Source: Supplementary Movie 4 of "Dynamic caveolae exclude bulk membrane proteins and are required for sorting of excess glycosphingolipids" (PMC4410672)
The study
Caveolae are small flask-shaped invaginations of the plasma membrane, with a coat containing caveolin and cavin proteins. The authors tag these proteins at their own genes, to avoid overexpression, and ask how caveolae behave in living cells, what their membrane contains and what they do in lipid traffic.

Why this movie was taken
It is an example of a FRAP (fluorescence recovery after photobleaching) experiment. Live mouse NIH3T3 fibroblasts express caveolin-1-GFP from the endogenous gene by genome editing; no other treatment is stated for this movie. The single greyscale panel shows GFP fluorescence by confocal microscopy (63x objective, 37 °C). In the general protocol, three frames are taken, a region 8 µm across is bleached at full laser power, and it is then followed at low laser power at one frame per 2 s. The movie covers 5 min in total. No clock or scale bar is printed.

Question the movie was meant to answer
Does caveolin-1-GFP signal return to the bleached area, and if so, in what form?

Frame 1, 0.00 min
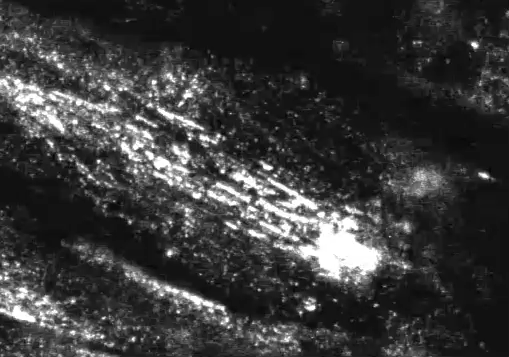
These fibroblasts carry caveolin-1 in their plasma membrane, where, as known from other work, roughly 150 copies oligomerise with cavins to coat each flask-shaped caveola (PMC5552771). Because the GFP is on the endogenous gene, signal reports caveolin at native levels. Single caveolae (roughly 60–80 nm) are below the resolution limit, so each punctum may be one caveola or a cluster, and some could be endosomal or vesicular caveolin.

FRAP asks how caveolin moves. If it exchanged freely as small units, a bleached patch should refill diffusely; if it stays locked in stable coats, the patch should remain dark except where intact fluorescent caveolae arrive from outside, by sliding in the membrane or by vesicle traffic.

The system appears to be in its pre-bleach steady state, as no cleared circle interrupts the pattern. The elongated central cell concentrates caveolin in discrete puncta and in streaks parallel to its long axis, probably caveolae lined up along stress fibres, with which they co-align through filamin A in other cells (PMC8076160). One end holds a saturated mass, perhaps densely packed caveolae at a retracting rear, or an internal pool; one frame cannot decide. Between the streaks, puncta are dimmer and sparser, and neighbouring cells show similar spots, with one caveolin-rich margin.

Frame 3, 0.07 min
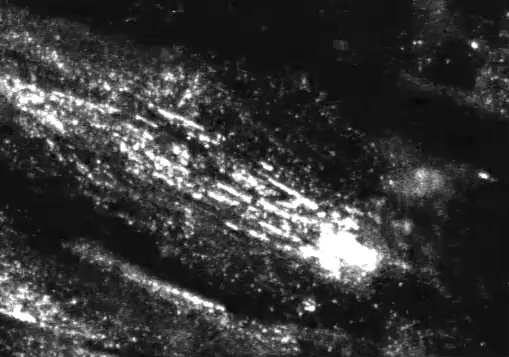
Two populations of caveolin-1 now separate by mobility, still before any bleaching: no cleared circle appears, and these four seconds fit the protocol's three baseline frames. The streaks and large clusters along the cell's axis hold their position and nearly all their shape, as expected if their caveolae are tethered, probably by cortical actin or stress fibres. The saturated mass at the cell's end also stays put.

Between and beside the streaks, the dim, small puncta are less constant. One isolated bright spot near the lower edge of the central cell keeps its brightness for two frames and then spreads into a dim, blurred patch at the same place. It is probably a caveolin-bearing vesicle or endosome leaving the focal plane, although a cluster dispersing into the membrane would look similar; bleaching would dim a single spot without spreading it. Most other flicker among the faint puncta cannot be tracked at 2 s intervals, so it could be short movements or noise.

This sets the baseline: unbleached streaks are stable on this timescale, so any later loss confined to a circle would be the bleach.

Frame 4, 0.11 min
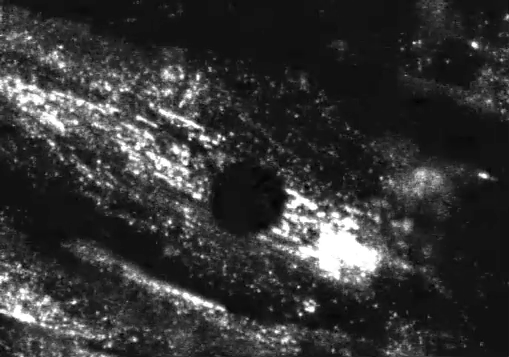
The bleach has now hit the caveolin-rich middle of the central cell, destroying GFP fluorescence in a circle. Its caveolae are presumably still in place but invisible, since bleaching damages the fluorophore rather than the coat. Streaks running through the region now stop at its border, while their continuations toward the saturated mass and the clusters on the opposite side stay bright, so this is not cell retraction or a focus shift.

The border is fairly sharp, with only slight dimming just outside, probably from stray bleaching light. Freely diffusing small membrane proteins would be expected to blur it within seconds, so most caveolin-1 is not exchanging that fast, consistent with stable coats. No distinct puncta have appeared inside yet, but it is too early to judge recovery.

Taking the circle as the stated 8 µm, the longest streaks span several micrometres, far larger than one caveola, which supports reading them as rows of many.

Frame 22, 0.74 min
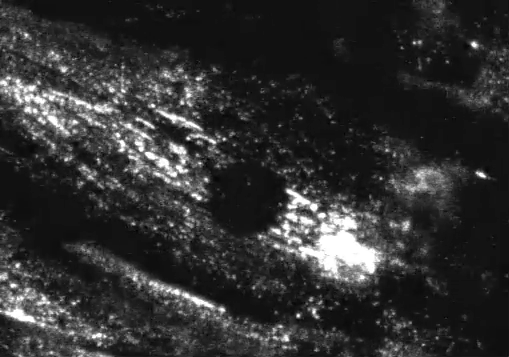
Caveolin-1 is not refilling the bleached area as a diffuse pool: about 38 s after the bleach, the circle has regained only about 1% of its signal and the streak ends facing the saturated mass still stop at its edge. Most of the coat protein therefore neither exchanges with a mobile pool nor spreads through the membrane on this timescale. What does return is punctate. The circle held no spots in the first frames, and now holds three or four faint ones at a time. One in the upper half keeps its place for about 8 s, so it is unlikely to be noise, and another sits just inside the rim facing the saturated mass, where faint spots had flickered before. Both would suit intact caveolae or caveolin-bearing vesicles arriving from outside, but their routes were not seen.

Outside, the main streaks keep their positions while the caveolin clusters between them slowly rearrange. A rounded cluster above the streaks loses its form within about 12 s, probably by dispersing or leaving focus. So caveolae nearby may be locally mobile without mixing into the circle. The dense regions also dim modestly, probably from imaging bleaching or slight focus drift, which would slightly mask any recovery.

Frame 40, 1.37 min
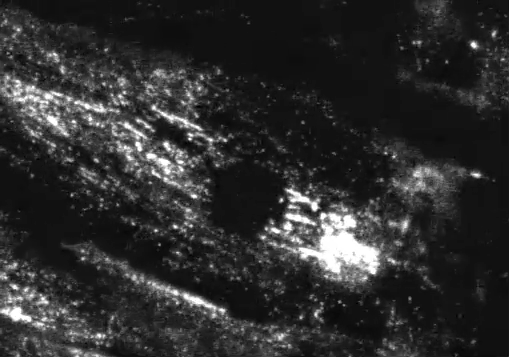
Caveolin-1 in the bleached membrane is still not replaced as a diffuse pool: about 75 s after the bleach the circle remains dark, with no bright front creeping in. A few puncta do stay, however. The faint one in the upper half wanders within roughly half a micrometre and remains visible for most of the interval, missing only in the last two frames. The one just inside the rim facing the saturated mass can be followed throughout, and roughly doubles in brightness in the last 6 s, when two touching spots are briefly seen there. A second caveola or vesicle probably joined it, although a focus change could contribute. Entry as discrete, lasting units is what stable coats would predict.

Nearby caveolin assemblies rearrange without flowing in. Between the circle and the saturated mass, the oblique streak at the border stays continuous, while a pair of short clusters below it joins into one bar. Caveolae, or groups of them, probably shift over short distances there, perhaps as the underlying actin remodels. On the opposite side, the main streaks persist while the coarse clusters beside them become dimmer and less distinct, partly through gradual imaging bleaching.

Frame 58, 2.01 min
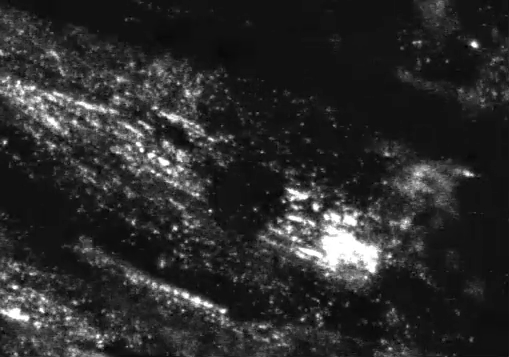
Caveolin-1 now returns to the bleached membrane in a visible but sparse, punctate form. At about 1.5 min a bright punctum appears roughly 2.4 µm inside the border, deep enough to have travelled or come from the cytoplasm, and stays near that place to the end of the interval, more than 30 s. A fainter one settles nearer the saturated mass, about 1.8 µm inside, and also stays. Spots inside roughly double in number, to about nine at a time, yet total signal is only about 3% of the original and no gradient creeps in.

One arrival is much more mobile. A second bright punctum appears beside the first, touches it, and 2 s later a similar one sits about 1.6 µm away near the border. This is probably a caveolin-bearing vesicle or detached caveola moving in and out, though identity is uncertain at this frame rate. Its neighbour staying put shows mobile and confined units side by side.

Outside, the long streaks persist. A brighter punctum beneath the central cell appears and fades within about 10 s, consistent with a vesicle crossing the focal plane. The neighbour's margin loses part of its fine pointed tip, through slight retraction or focus change. Beyond the saturated mass, a bright-tipped tapered process has drawn back almost 1 µm toward the diffuse caveolin patch there, probably a cell extension retracting.

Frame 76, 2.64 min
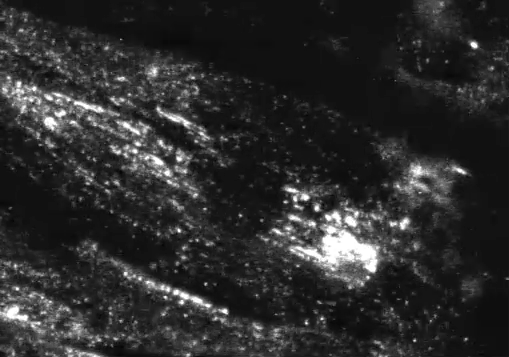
Caveolin-1 keeps a sparse set of puncta inside the bleached membrane more than two and a half minutes after the bleach, without building up. The bright punctum deep inside holds its place until about 2.3 min, some 50 s in all, then fades within about 4 s. Its abrupt loss suggests a vesicle or detached caveola leaving the focal plane, because a coat losing subunits or GFP bleaching would dim it gradually. The fainter one nearer the saturated mass stays throughout, and the rim punctum also holds, so these are probably confined caveolae. Two new bright puncta appear in the part facing the neighbouring cell as the interval ends. Arrivals and losses roughly balance at about nine spots, which keeps total recovery near 3%.

The unbleached side shows clearer reorganisation. The long streaks hold their lines, consistent with anchorage, while the row of bright beads below them merges into a less distinct band. Further back, an elongated patch condenses over about 20 s into a compact cluster that holds to the end of the interval. Caveolae probably gather there locally, although an endosomal accumulation or membrane tilting into focus would look similar. The caveolin-poor gap between streaks first widens, then narrows to a slit, suggesting that the nearby membrane or cortex is shifting.

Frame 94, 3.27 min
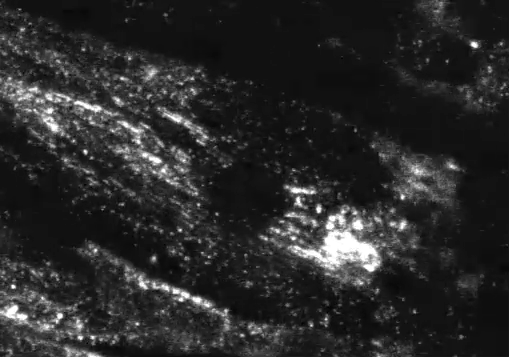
Caveolin-1 inside the bleached membrane thins out again more than three minutes after the bleach. A bright punctum that had just appeared drifts about 1 µm toward the border over some 20 s, then fades, and the faint one nearer the saturated mass also shifts toward the border until it can no longer be separated from it. The rim punctum rejoins the clusters outside. Only faint spots remain and the centre is dark. Caveolin units therefore come and go individually, as vesicles or mobile caveolae would, while the resident coats stay bleached.

Caveolin assemblies next to the circle still reorganise. On the side facing the saturated mass, separate spots join into a short bar within about 20 s, and it then holds its place at the border. Caveolae probably cluster or align there along the cortex. The long streaks on the opposite side persist.

The compact cluster further back loosens into an oblique, elongated patch, so such gatherings are reversible or change with focus. Between the central cell and its neighbour, a blurred spot appears, sharpens and stays nearly stationary for about 20 s, perhaps a caveolin-bearing vesicle or a thin process entering focus. Beyond the saturated mass, the bright-tipped process keeps withdrawing steadily, at about 1.3 µm per minute.

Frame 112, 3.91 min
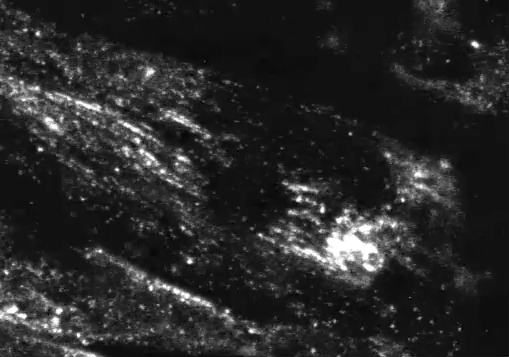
Caveolin-1 still does not refill the bleached membrane diffusely almost four minutes after the bleach, but single puncta again enter and stay. One appears about 3.5 min, some 2 µm inside the border, and keeps its place within a few tenths of a micrometre for the remaining 25 s. Another appears about 3.7 min just inside the rim facing the neighbouring cell and also stays, after a spot was briefly seen on that rim. Their stillness fits caveolae held in the membrane; how they got there was not seen. The bar facing the saturated mass breaks into two segments and rejoins as a more oblique line without advancing, so dense neighbouring caveolae rearrange without spreading in.

The saturated mass now reveals more of its organisation. At its far edge, caveolin outlines a ring around a centre that darkens further, and the round spots bordering the mass gradually join into a broken arc. Taking the circle as 8 µm, the ring is about 2 µm across, far larger than one caveola. Caveolin probably lines a large endosome, vacuole or membrane fold there, although a rosette of clustered caveolae is possible; loss of saturation as the cell dims may also simply expose it.

Beneath the central cell, one punctum stays almost stationary for about 20 s, so some isolated caveolin structures are also confined.

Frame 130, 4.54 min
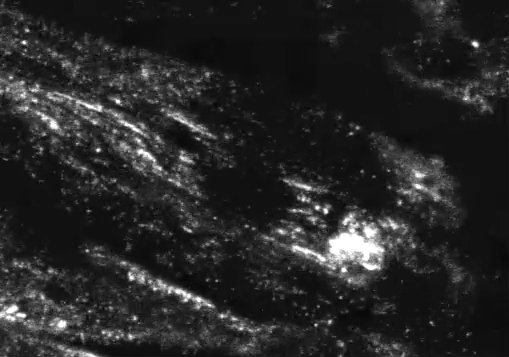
Caveolin-1 now enters the bleached membrane at its rim in a way that can be followed. On the side facing the neighbouring cell, the tip of a caveolin streak at the border reaches the punctum that sat just inside. The punctum brightens, moves roughly 0.7 µm further along and inward over about 20 s, then resolves into a pair that persists. Caveolae probably slid in as a small cluster, along the membrane or an actin track, although a second structure coming into focus could explain the pairing. The faint punctum deeper inside remains nearly in place, dimming. Elsewhere the centre stays dark with no inward gradient, so most caveolin still sits in coats that neither exchange subunits nor travel far.

Between the border bars and the saturated mass, an elongated spot condenses into one bright punctum, then resolves within about 6 s into two neighbours that persist. A caveolar cluster or caveolin-bearing endosome probably separated there. The border bar keeps its place and becomes thinner.

The ring persists with its centre still dim, while its lower rim stands out as a crescent, as a deforming or tilting membrane compartment might. Beyond the mass, the bright tip of the withdrawing process reaches the diffuse patch and merges with it, so that extension has been drawn in by more than 4 µm since the start.

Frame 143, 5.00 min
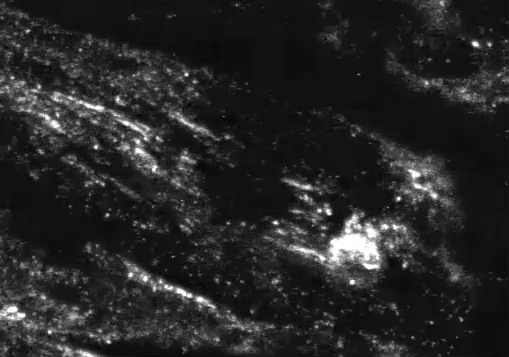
Caveolin-1 ends the movie with most of the bleached membrane still dark, almost five minutes after the bleach. Only about 3% of the original signal has returned, no more than two to three minutes earlier, and it consists of discrete puncta. The pair that entered from the side facing the neighbouring cell holds its place about 1 µm inside, and on that side the sparse caveolin pattern now reaches roughly 1.3 µm into the former circle. The surrounding pattern has not drifted as a whole, so this is probably local sliding of caveolae over short distances. The bars facing the saturated mass stop at the border, and the centre is dark. The return is therefore punctate and slight, which fits stable coats that are mostly confined and occasionally move as intact units.

Caveolin in the neighbouring cell's margin resolves from an uneven band into a narrower row of distinct puncta, most clearly in the last 10–15 s, and its faint outer extension thins. Each bead is probably one caveola or a small cluster held along the cell edge, though a slight focus shift could also sharpen them. In the central cell, a broken row beneath the long streaks becomes a more continuous line, perhaps through alignment along a stress fibre. A punctum also stays beside the saturated mass for at least 12 s; its origin is unclear.

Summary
Caveolin-1, expressed at native levels, lies in puncta and long streaks along the central fibroblast's axis, probably rows of caveolae held by the cortex or stress fibres, with a saturated mass at one end. Through 0.07 min the streaks were stable, while faint puncta flickered. By 0.11 min the bleach had destroyed GFP fluorescence in a sharp-edged circle, presumably leaving the caveolae in place but dark. No diffuse refilling followed. Instead, single puncta appeared inside, three to five at a time by 0.74–1.37 min and about nine from 1.5 min on. Some stayed in place for tens of seconds, one bright one for about 50 s (1.5–2.3 min), while others moved a micrometre or more. After thinning near 3.27 min, new puncta settled from 3.5 min, and a small cluster entered from the rim at about 4.1 min and was still there at 5.00 min. Total signal levelled off near 3% of the original. Outside, the main streaks held their lines while nearby clusters split, merged and realigned, and a ring emerged in the mass by about 3.3 min. Most caveolin-1 thus behaved as stable, locally confined assemblies, with a small fraction moving as intact units. Gradual dimming, probably imaging bleaching with some focus change, limits detection of weak recovery.

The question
Caveolin-1-GFP signal returns to the bleached area only slightly, and it returns as discrete puncta. The frames at 0.11, 1.55, 2.01, 4.12 and 5.00 min show this best: no gradient moves inward and streaks still stop near the border, while separate spots appear inside, some staying and some moving on. The same spot detection finds nothing in the first frames after the bleach, so the later puncta are not a fixed background. This argues against a large, freely diffusing pool or subunit exchange between coats, and favours arrival of whole caveolae, clusters or caveolin-bearing vesicles. In other cells too, tracked caveolae are mostly stable at the surface, with a minority moving rapidly (PMC9929934). What the movie leaves open is the route of most arrivals, since 2 s steps rarely show entry, and whether each punctum carries a complete coat, since cavin is not labelled here. It is one dimming cell, partly saturated before the bleach and with a black level that could hide very weak diffuse signal, so the 3% is approximate.

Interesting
1. Two kinds of caveolin punctum occupy the same bleached membrane: one stayed near its place for about 50 s while another beside it appeared, touched it and was apparently 1.6 µm away 2 s later (1.5–1.8 min). Caveolae still attached to the surface may sit next to detached carriers. Confidence is high that both behaviours occur, low for their identity. Faster imaging with a cavin label and a surface-accessible membrane quencher would separate them.

2. The saturated mass loses its uniform appearance and shows a ring about 2 µm across (clear by 3.3 min). It may include caveolin-lined endosomes, a vacuole or folded membrane as well as surface caveolae. Confidence is low, since dimming below saturation could simply reveal existing structure. Cavin and endosome markers, a surface-membrane dye and correlative electron microscopy would distinguish these.

3. Beyond the mass, a tapered process with a caveolin-bright tip withdraws steadily by more than 4 µm, at about 1.3 µm per minute, until its tip merges with a diffuse caveolin patch at about 4.1 min, while the patch gains a defined margin and short bright streaks. A cell extension is probably retracting, with caveolae concentrated at its end; caveolae are also found at the rear of migrating cells in other work (PMC11509677). The withdrawal is clear, its cause and the owner of the process uncertain. Membrane and adhesion markers with myosin inhibition would test whether contraction drives it.

